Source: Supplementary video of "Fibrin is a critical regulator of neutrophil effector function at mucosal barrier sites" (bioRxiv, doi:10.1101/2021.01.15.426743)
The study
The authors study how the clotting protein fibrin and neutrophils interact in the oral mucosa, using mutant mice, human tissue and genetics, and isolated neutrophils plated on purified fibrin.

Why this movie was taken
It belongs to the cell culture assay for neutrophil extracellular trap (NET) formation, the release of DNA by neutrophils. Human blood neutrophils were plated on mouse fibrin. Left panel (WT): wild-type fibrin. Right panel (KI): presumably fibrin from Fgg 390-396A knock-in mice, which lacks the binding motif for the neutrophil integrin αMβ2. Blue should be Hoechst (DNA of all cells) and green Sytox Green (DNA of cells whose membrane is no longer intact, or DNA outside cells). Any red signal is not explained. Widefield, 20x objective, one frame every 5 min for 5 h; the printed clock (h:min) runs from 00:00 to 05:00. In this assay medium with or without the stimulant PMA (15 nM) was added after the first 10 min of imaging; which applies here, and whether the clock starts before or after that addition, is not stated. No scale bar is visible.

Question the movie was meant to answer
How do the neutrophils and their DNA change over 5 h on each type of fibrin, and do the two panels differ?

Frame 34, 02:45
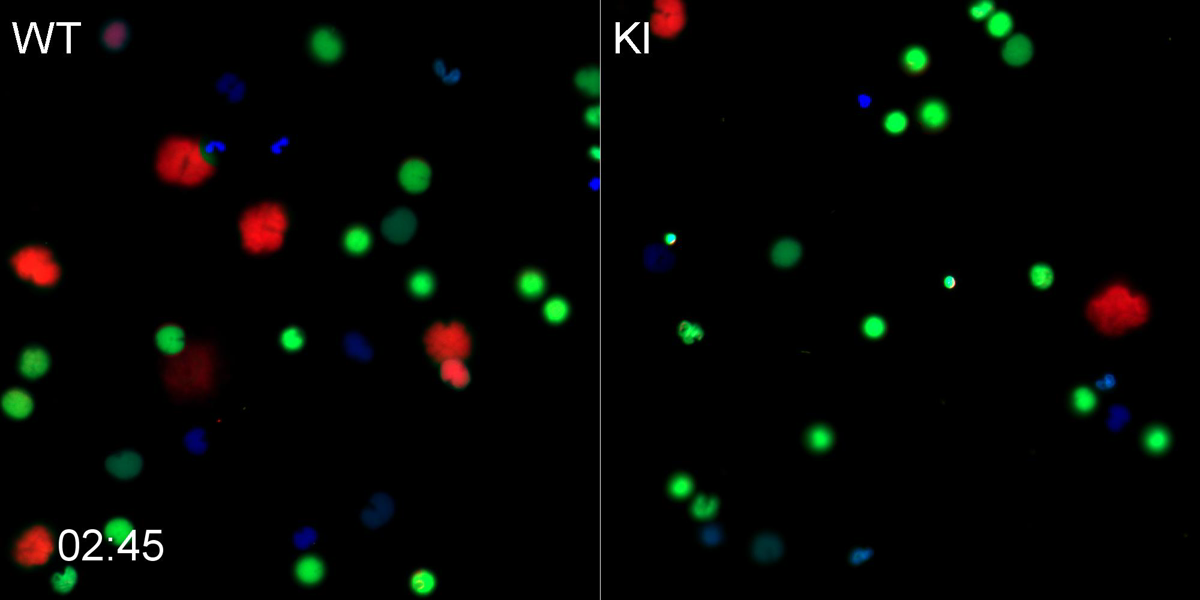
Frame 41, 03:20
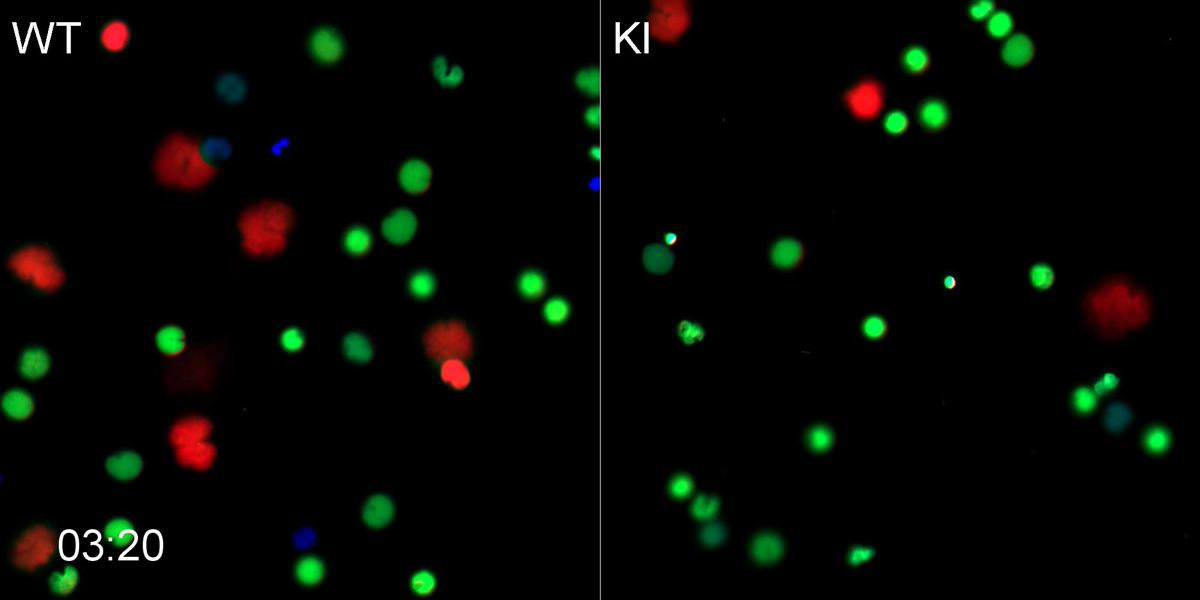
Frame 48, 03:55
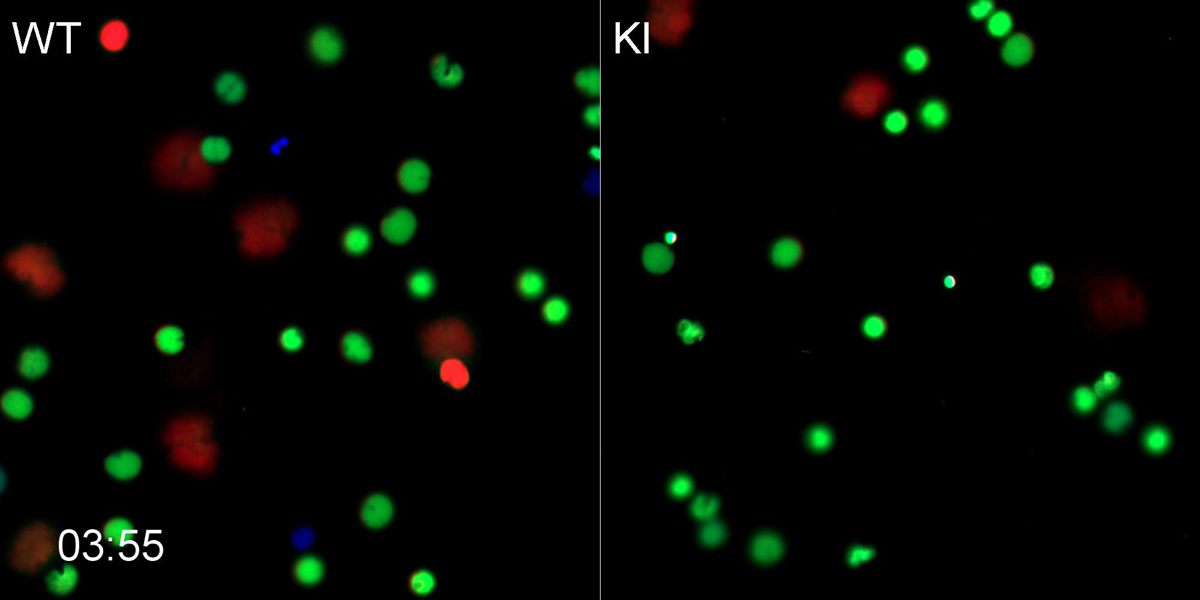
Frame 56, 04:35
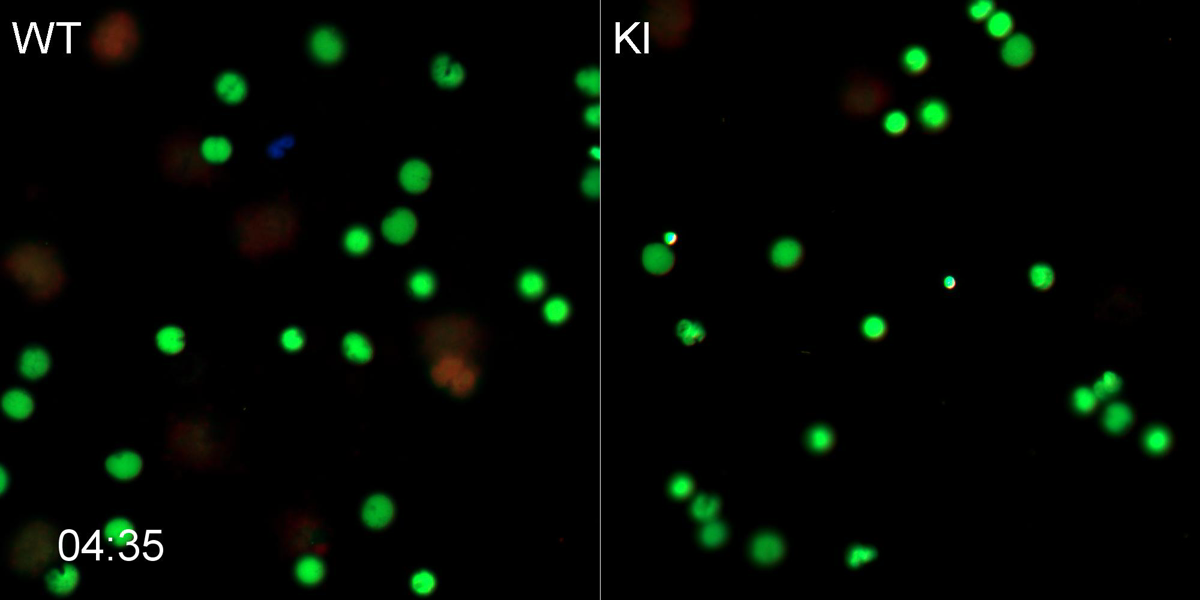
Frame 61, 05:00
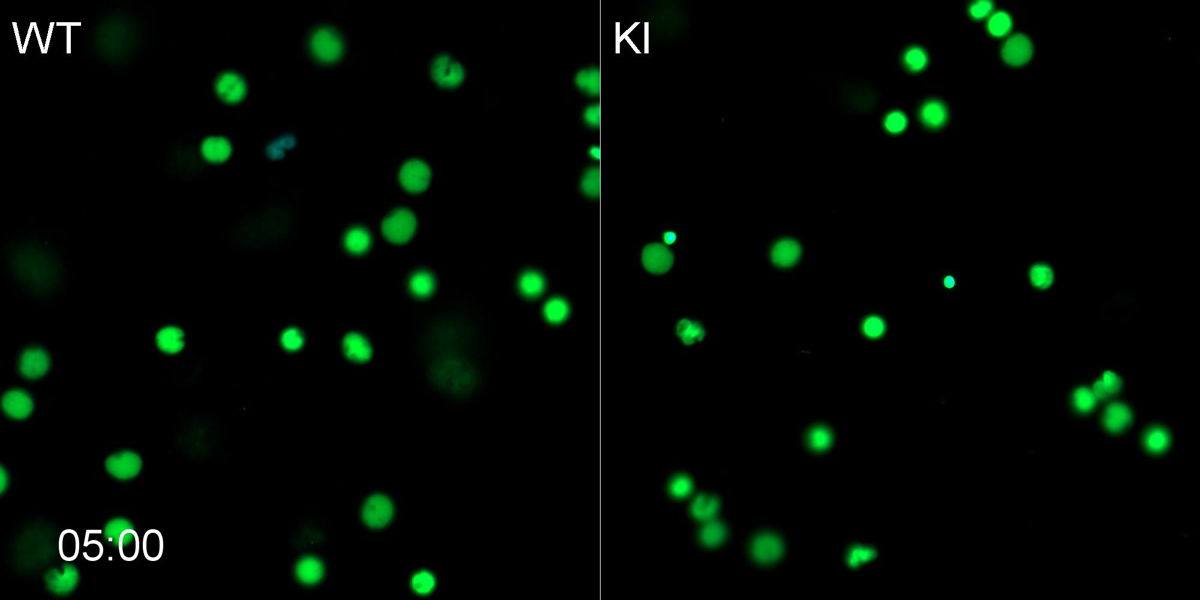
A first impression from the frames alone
Sytox enters one lobe or half of a nucleus before the other, and this state lasts long enough to be caught twice at 5 min sampling. Seen: at 03:15 one lobe is Sytox-bright while the other is still mainly Hoechst-positive, with both filled and expanded by 03:20. Note 8 records a second half-filled nucleus at 04:10. Established: a small dye should cross a freely permeable nucleus in seconds. Inference: the lobes are separately sealed compartments, the dye is captured by the first chromatin it meets, or a tear advances over minutes. This would make lobe-by-lobe opening a real step in release.

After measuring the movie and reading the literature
DNA dye enters some bursting neutrophils unevenly
In 3 of 11 bursting neutrophils a dye for exposed DNA was caught brighter on one side for a single frame, which is expected when dye enters through a local opening and does not show that the lobes of the nucleus open one by one.

What cannot be tested comes first: the cause. The film has no membrane or envelope marker and one frame per 5 min, and the one indirect test of a local burst, whether the DNA outline moves towards the Sytox-bright side, did not support it.

The film follows human neutrophils on fibrin after PMA. Red is not a third dye: the authors subtracted the last Sytox frame from the series and coloured the remainder red as 'NETosis'. Red plus green estimates Sytox.

The first reader saw two nuclei in which one lobe or half filled first. An uneven onset is real in 3 of 11 scored NET-type events (02:05, 03:15, 04:10). Half-to-half ratios of 1.33, 1.19 and 1.42 fell to 0.98, 0.98 and 1.08 one frame later; the other eight began at 1.03-1.12. Sytox was then at 34%, 55% and 75% of the next frame's total. All three are in the WT panel, too few to compare panels.

The lobe description does not hold. At 03:15 dye rises gradually and the dim end is already stained. At 02:05 both lobes carry dye. At 04:10 the nucleus had been a single disc, and a plume lies beside a Hoechst-rich body. In a slowly filling cell with two clear lobes, both turn green together. Nor does the state last long: no cell shows it twice, and 3 catches in 11 imply about 1.4 min (0.3-3.0).

The reader's inference needed dye to cross an open nucleus in seconds. At 0.2 uM, supply to DNA alone may take tens of seconds to minutes, by an estimate with assumed site numbers. After a single membrane pore, Sytox Green was published to light the nucleus first on the pore side and even out over minutes (PMC5574961). In PMA-driven NETosis lobules merge early and the membrane later ruptures at one point (PMC6138659). Local opening with binding-slowed filling is thus my preferred cause, at about 70%.

Evidence against it: one cell at 65% of its next-frame signal was already even, and the direction test failed. Slow fillers were even in 22 of 25 cells; one uneven one follows DNA thickness. A tear advancing over minutes remains possible.

The source paper's Fig. 4E-G gives hourly images and counts, with no onset pattern. Images of Supplementary Figs 5 and 6 could not be displayed; legends were read. What is left as new is small: a known dye-entry pattern, seen in 3 of 11 neutrophils.

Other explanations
1. Sealed lobes opened one after another, about 4%. For: the step at the groove in frame 26. Against: both lobes carry dye in frames 26 and 40; frame 51 had no lobes. In a slowly filling cell that keeps separate lobes (446,72; frames 32-61) both lobes turn from blue to green together over the same frames, one a little brighter (ratio 1.32 early, 1.27 at the end).
2. A nuclear or cell tear that advances over minutes, about 15%. For: all three cells are still expanding. Against: never seen in two frames; not separable at 5 min.
3. Uneven chromatin thickness or motion between the Hoechst and Sytox exposures, about 8%. For: slow cell 291,339 is uneven (1.29) but with Hoechst and Sytox bright in the same place, i.e. DNA thickness. Against: in frames 26 and 40 the bright Sytox side is not the bright Hoechst side.
4. Subtraction or display artefact, about 2%. Red+green restores the sum; signals below saturation; no drift.
5. Two overlapping cells, about 1%. One Hoechst body precedes each event.

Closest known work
Nearest: PMC5574961 (opened, passages): Sytox Green entering through one ultrasound-made pore; nuclear signal starts on the pore side after about 1 min and becomes more homogeneous over minutes. Same: one-sided nuclear Sytox filling over minutes. Differs: other cells, pore made by microbubbles, other dye dose. Left as new: only that a similar one-sided onset is seen in 3 of 11 PMA-treated neutrophils on fibrin.
PMC6138659 (opened, passages): PMA human neutrophils; lamin B1 tears at one or more sites as chromatin starts to swell, lobules merge, the plasma membrane later ruptures at one partly predictable point. Differs: Hoechst and membrane dye, no Sytox gradient in the passages read.
PMC10285529 (opened, passages): Hoechst/Sytox stages with a permeabilised class of widely varying Sytox brightness; no half-filled state in the passages read.
PMC5423591 (opened by keyword): nothing relevant found. PMC7132277 could not be opened.

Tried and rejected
Lobe-by-lobe filling: against it are profiles, prior outlines and a lobed slow filler.
Long-lived state: 2 catches in 11 events at 5 min sampling give a mean of 0.9 min (95% 0.1-2.6), 3 in 11 give 1.4 min (0.3-3.0).
Bright side = direction of expansion: tested, not supported.
Slow fillers all even: tested, 3 of 25 reach 1.2. One (446,72) keeps its ratio to the end, one (291,339) follows DNA thickness, one (215,149; 2.19) sits near a bursting cell and was not inspected further.
Frame 25 cell 446,343: first mask gave 1.23 because of a neighbour; cleaned 1.12 -> 1.04, not counted.
Saturation, subtraction, drift and overlap were checked. Cells or debris present for one or two frames were excluded by eye. Two slow reddish WT cells (115,98; 453,435) gave no mask and were left out. A check failed; the a check crop cut the cell off and was redone.

